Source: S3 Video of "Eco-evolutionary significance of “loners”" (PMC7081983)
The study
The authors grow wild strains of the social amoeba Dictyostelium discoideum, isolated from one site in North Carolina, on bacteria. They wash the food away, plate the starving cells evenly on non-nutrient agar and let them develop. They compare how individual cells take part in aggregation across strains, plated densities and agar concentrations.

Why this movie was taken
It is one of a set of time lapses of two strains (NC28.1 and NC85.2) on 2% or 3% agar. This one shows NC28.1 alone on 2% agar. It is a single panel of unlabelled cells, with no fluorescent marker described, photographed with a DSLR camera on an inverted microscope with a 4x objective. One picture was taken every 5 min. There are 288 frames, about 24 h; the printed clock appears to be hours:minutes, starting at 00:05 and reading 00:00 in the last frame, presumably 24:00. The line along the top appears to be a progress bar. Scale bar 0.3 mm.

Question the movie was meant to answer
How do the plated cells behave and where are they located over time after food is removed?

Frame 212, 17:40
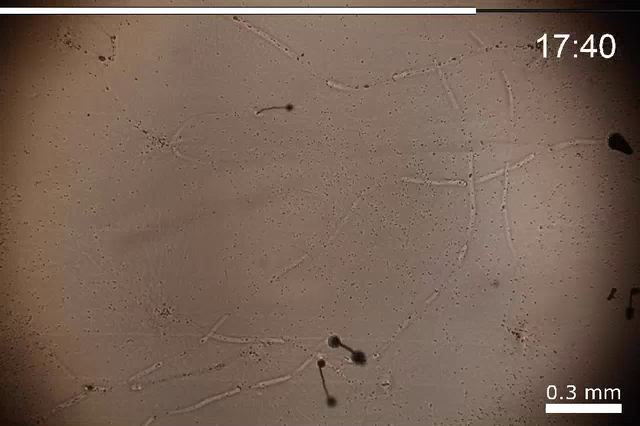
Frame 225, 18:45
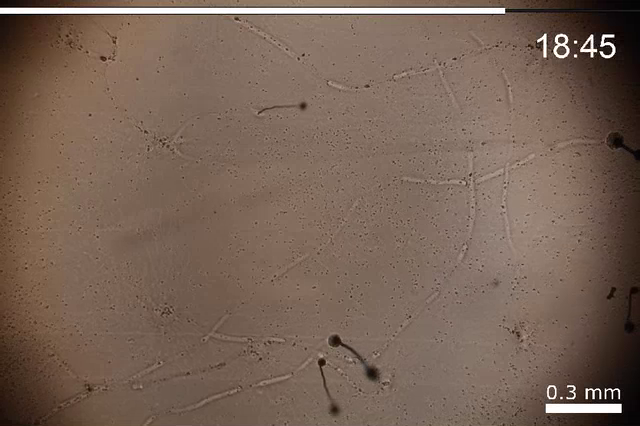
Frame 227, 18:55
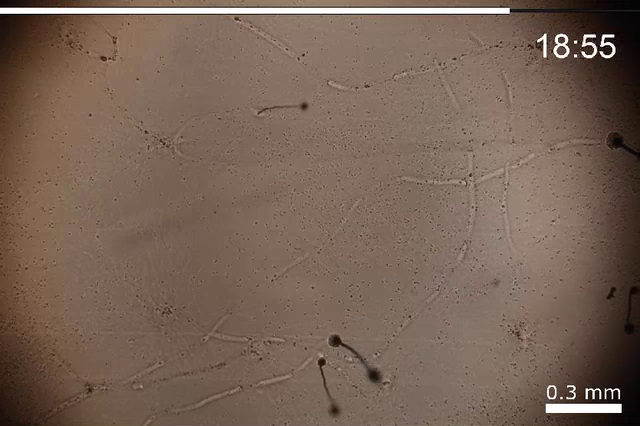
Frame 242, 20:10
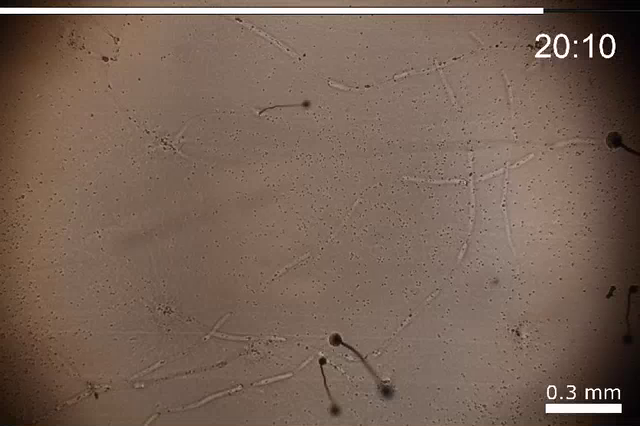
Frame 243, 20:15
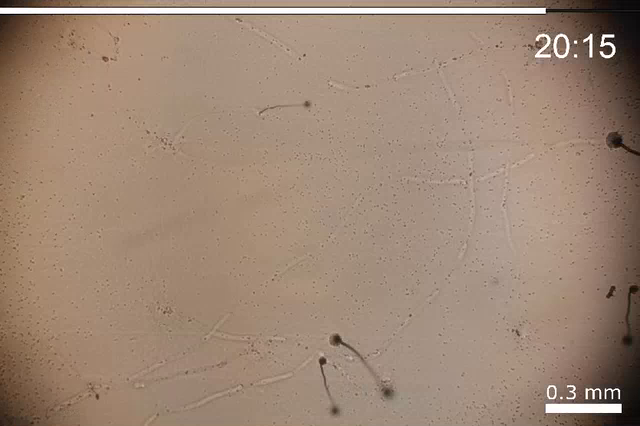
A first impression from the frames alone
Old slug trails become increasingly beaded with dark specks, as if they trap loners. The Y-slug trail is pale with few marks around 17:05–17:50 but looks studded with dark specks by about 19:50 and more so at 22:35–00:00. Other trails also look more beaded late on. The notes find that specks on open agar wander while marks on trails hold still. If wandering cells enter trails and stop, collapsed slime sheath would act as a sink for loners. That would alter where non-aggregators end up and could bias loner counts. Alternatively, cells shed inside the sheath may darken or round up, or the specks may only become easier to see as the video settles.

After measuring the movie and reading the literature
Some old slug trails gather moving cells
In one movie, about half of the traced slime trails left by crawling slugs gather more specks over the last hours, but the added specks keep moving in and out rather than being trapped, and whether they linger longer than on open agar is not settled.

When a Dictyostelium slug crawls away it leaves a collapsed tube of slime. The first reader saw these tubes become beaded with dark specks and proposed that they trap non-aggregating cells.

What speaks against a general effect comes first. It did not repeat convincingly in S1, the only other opened movie with usable trails; S2, S4 and S5 have none to measure. Specks also become more numerous across the whole field, by 48%, and enrichment relative to nearby agar grows in only 7 of 11 segments.

The beading itself is real in places. Crops show the Y-slug trail left of the junction nearly clean at frames 205-214 and studded by frame 238, while the wide lower-left trail stays mostly clear. With fixed marks removed, that segment rises from 7.9 to 12.2 moving specks per frame, and 6 of 11 segments rise more than any of their eight parallel control lines, 5 of 11 at stricter thresholds. Synthetic specks are found about equally well on and off the trails tested.

The trap idea fails in its strong form. Most motionless specks were present from the frame the slug left, as expected for shed cells, a known phenomenon. The late additions wander. Crossings of the trail edge balance at 298 in and 296 out, and the exit rate of 0.056 per frame is far from the 0.01 of a simulated sticky band.

A weaker version, that cells linger, is not settled. Exit rates are lower on trails, with a masked ratio of 0.72, and lower than all eight placebo bands. But placebo bands vary, one or two segments go the other way under strict masking, and the interval for long tracks reaches 1.08. Decisively, a simulation without any retention but with six flickering fixed marks in the band gives ratios of 0.63-0.76. I therefore do not claim longer stay. Motion is not clearly aligned with the trail, and on-trail steps are not shorter late.

The source paper notes that slugs pick up and shed cells and stops its counted samples at slug stage, so its counts should be little affected; that is inference. Its viewed figures do not plot old trails. Searches found no report of outside amoebae gathering in them. What remains is a modest local excess of moving specks on about half the segments of one movie, cause untested. Labelled loners on agar with pre-laid trails, imaged more often, would decide it.

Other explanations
(a) Cells enter and stop, the strong trap: about 5%. Against: balanced crossings, wandering kymograph tracks, late step 1.09 px on and 1.06 off for Y-left. A simulated sticky band gave exit hazard about 0.01; measured 0.056.
(b) Cells already in the sheath become motile or easier to see: about 15%. For: fixed marks date from slug departure; tracks starting exceed tracks ending in the Y-left band, 55 to 45, and in the central band, 55 to 47. Against: the middle vertical reverses, 43 to 55, and many cells cross edges.
(c) Visibility, codec, residual fixed marks and loner spreading explain everything: about 25%. For: field counts rise 48%, relative enrichment rises in only 7 of 11, flickering marks can mimic lower exit rates. Against: 6 of 11 segments exceed all eight controls, and crops show the Y-left beading directly.

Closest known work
Nearest paper opened: PMC4627915 (passages). It says cells are left behind in the slime trail as slugs migrate and can seed new colonies, citing older work not opened. Same: cells on trails, as the fixed specks here. Different: shed cells only. What is left as new is the late excess of moving specks on some trails, with cause unknown.
PMC7081983 (source, opened): slugs shed and pick up cells; old trails not followed.
PMC4773522 (passages): sentinel cells sloughed on slug trails; shed cells, not wandering ones.
PMC8942472 (passages): actin waves of Dictyostelium guided by ridges on an engineered surface.
PMC4184345 (abstract opening only): non-aggregating cells by time lapse; trails not mentioned there.
PMC7377449 (abstract opening only): amoebae keep to adhesive stripes on a patterned surface.

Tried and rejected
Temporal medians show mainly fixed marks and lose most late Y-left beading. Counting all specks without subtraction is dominated by fixed marks and edge texture, for example wide lower-left 13.4 to 23.8; there Y-left enrichment falls, 3.10 to 2.72. Along-trail alignment: no clear difference from offset bands. Complete-visit dwell: inconsistent, Y-left 6.8 frames against 4.1-5.7, but middle vertical 6.0 against 5.8-8.9 and central 5.4 against 4.9-9.4. Masked crossings, 274 in and 233 out, are not read as capture because masking can hide exits. Exit rate as proof of retention: dropped after the flickering-mark simulations.

